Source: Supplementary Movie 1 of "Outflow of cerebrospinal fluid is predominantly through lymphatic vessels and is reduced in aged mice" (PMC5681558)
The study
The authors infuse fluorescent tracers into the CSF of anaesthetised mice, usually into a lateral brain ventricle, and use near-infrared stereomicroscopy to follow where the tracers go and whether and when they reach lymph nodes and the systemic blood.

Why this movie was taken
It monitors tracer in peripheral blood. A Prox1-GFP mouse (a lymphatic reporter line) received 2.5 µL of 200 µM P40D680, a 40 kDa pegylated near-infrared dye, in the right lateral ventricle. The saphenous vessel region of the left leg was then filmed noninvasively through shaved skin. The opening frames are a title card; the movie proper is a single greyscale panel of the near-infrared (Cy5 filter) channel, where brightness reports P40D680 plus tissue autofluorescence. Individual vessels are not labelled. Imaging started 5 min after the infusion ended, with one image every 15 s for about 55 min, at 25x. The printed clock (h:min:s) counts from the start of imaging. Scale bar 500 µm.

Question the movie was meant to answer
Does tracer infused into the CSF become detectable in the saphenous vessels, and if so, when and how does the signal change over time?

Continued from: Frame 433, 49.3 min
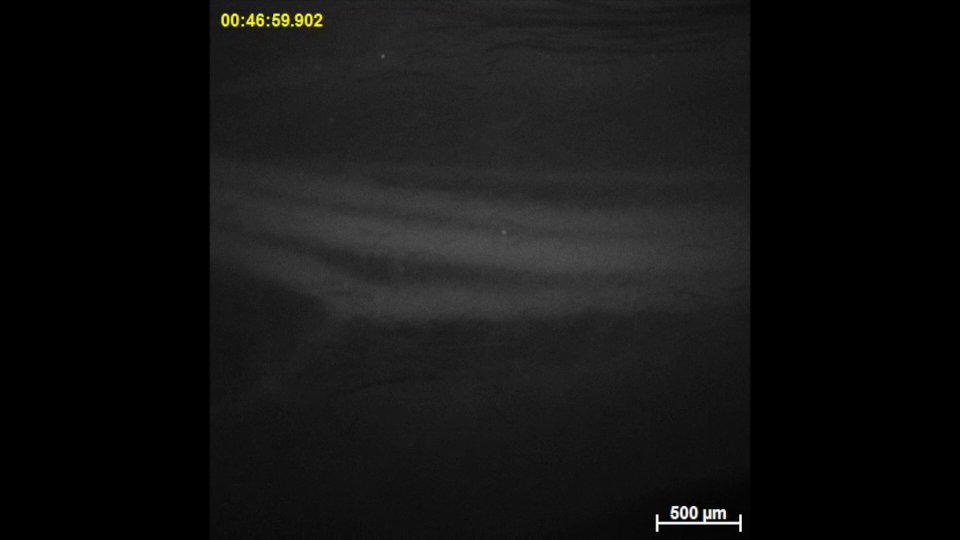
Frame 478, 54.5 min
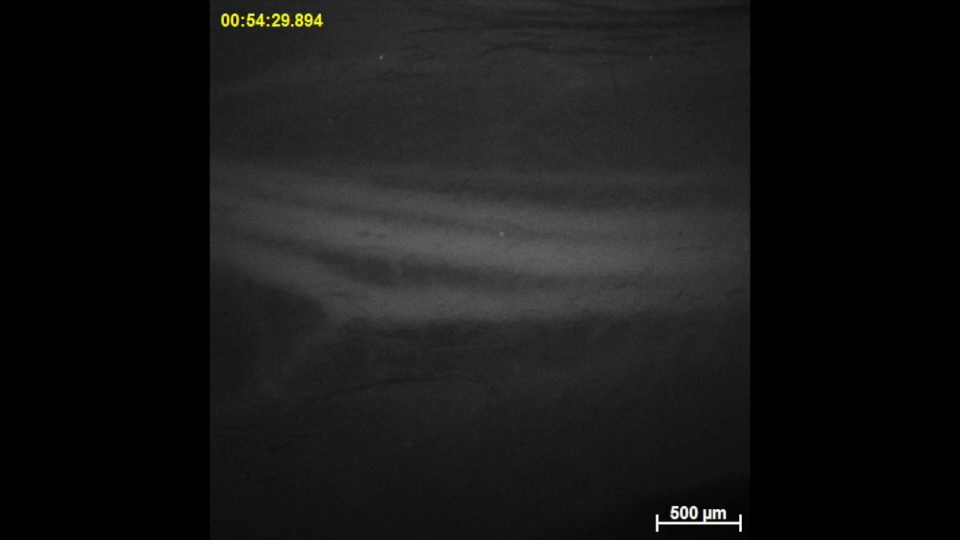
P40D680 is still building up in the blood almost an hour after infusion ended, so the CSF has not stopped supplying it. The saphenous bands brighten together over these 7.5 minutes while the skin specks drift only about 15 µm. After about 50 minutes on the clock the rise slows to roughly three-fifths of its earlier rate in the vessels and by at least as much in the tissue, so there is no plateau but perhaps the start of one. Four minutes are too short to tell slowing delivery from growing losses or a small change in illumination or focus. The oblique side branch also gains slightly, and a finer, angled vessel in the skin beside the bundle becomes discernible, as expected if the same plasma now marks smaller vessels.

A continued rise makes sense if much of the dose still lies upstream. At roughly 1% turnover per minute, more than half would remain in the CSF or its exit pathways even without a lag, and slow PEG clearance would let delivered tracer accumulate. In other work with this tracer, blood levels in anaesthetised mice still rose between 60 and 90 minutes after infusion (PMC6338719).

Collecting lymphatics may accompany these vessels, but they would probably receive tracer only after it leaked from blood, so they are unlikely to explain such broad, early bands. The movie therefore supports delayed, sustained entry into the circulation, apparent by eye from about 28-30 minutes after infusion. A lymphatic route fits that delay, but proof needs imaging of the nodes and outflow vessels.

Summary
CSF leaves the brain by draining from the ventricles through the subarachnoid space and then into blood, directly or via lymphatic vessels and nodes. The leg samples only the last step: circulating plasma should carry any P40D680 into the saphenous vessels within seconds to minutes.

At clock zero, 5 minutes after infusion, these vessels were indistinguishable from weakly autofluorescent tissue, whose glow then dimmed until about 14 minutes. A first faint gain along the vessels began at roughly 17 minutes (22 after infusion), when neighbouring images are averaged, and was distinct that way by 20. By eye they became discernible at about 23-25 minutes (28-30 after infusion) and plain by 30. At least three roughly parallel vessels and an oblique side branch then brightened together until the last image at 54.5 minutes (59.5 after infusion). The rise quickened until about 35-40 minutes, ran nearly steadily to 50, then slowed without reaching a plateau.

Blood therefore gained tracer faster than it lost it for at least half an hour. The delay probably reflects transit through CSF and its exit pathways plus the time needed to reach a detectable concentration. Since 40 kDa PEG is known to clear slowly, the rise probably reflects accumulation.

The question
Yes: CSF-infused P40D680 becomes detectable in the saphenous vessels. They are not visible at clock 0 (17.1 min), are at the edge of visibility at 20 minutes (30.8 min), plain by 30 minutes (37.7 min) and much brighter at 54.5 minutes (54.5 min). Onset by eye is about 28-30 minutes after infusion, and a few minutes earlier with averaging, followed by a sustained rise that eases only in the last four minutes.

The movie answers this clearly for detection and direction of change, but only partly for timing, because the sensitivity through skin is unknown and there is no pre-infusion image. One animal cannot establish variability: the companion leg movies describe onset near 22 minutes in a young mouse and 32 in an aged one.

The lag argues against prompt, bulk venous uptake and fits lymphatic transit, but slow venous entry would also fit this movie alone. The companion movies favour lymph: in another mouse a mandibular node and lymphatic vessel brighten about 12-13 minutes after infusion, well before leg blood does here, and in a third the posterior facial vein shows no visible tracer from 10 to about 30 minutes. These are different animals, so order within one mouse is not shown.

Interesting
Tissue around the vessels also brightens, though less. Capillary plasma, scattered light or leakage could explain it. The gain is clear, its cause uncertain. Co-injecting a larger intravascular dye of another colour and sectioning the skin would separate leakage from blood content.

Dark strips persist between the brightening vessels, yet the clearest one gains about two-thirds as much as the brightest vessel, probably largely from light scattered sideways. The strips could be perivascular tissue or the saphenous nerve, whose blood-nerve barrier should exclude tracer. I am confident of the strips but not their identity; nerve and vessel staining in the same leg would settle it.

The brightest vessel's rate of gain rises about fourfold between 20-23 and 34-39 minutes. Delivery that speeds up as tracer reaches more exits would explain this; a detection threshold alone would not, since the vessels were already measurable. After 50 minutes vessel and tissue gains both slow, which could mark falling delivery or a small optical change. I am confident of the quickening but not of the late slowing's cause, and displayed brightness may not be strictly proportional to tracer. Intensity curves calibrated with serial blood samples and intravenous dosing would recover the entry rate; imaging nodes and leg together would test whether nodes fill first in the same mouse.

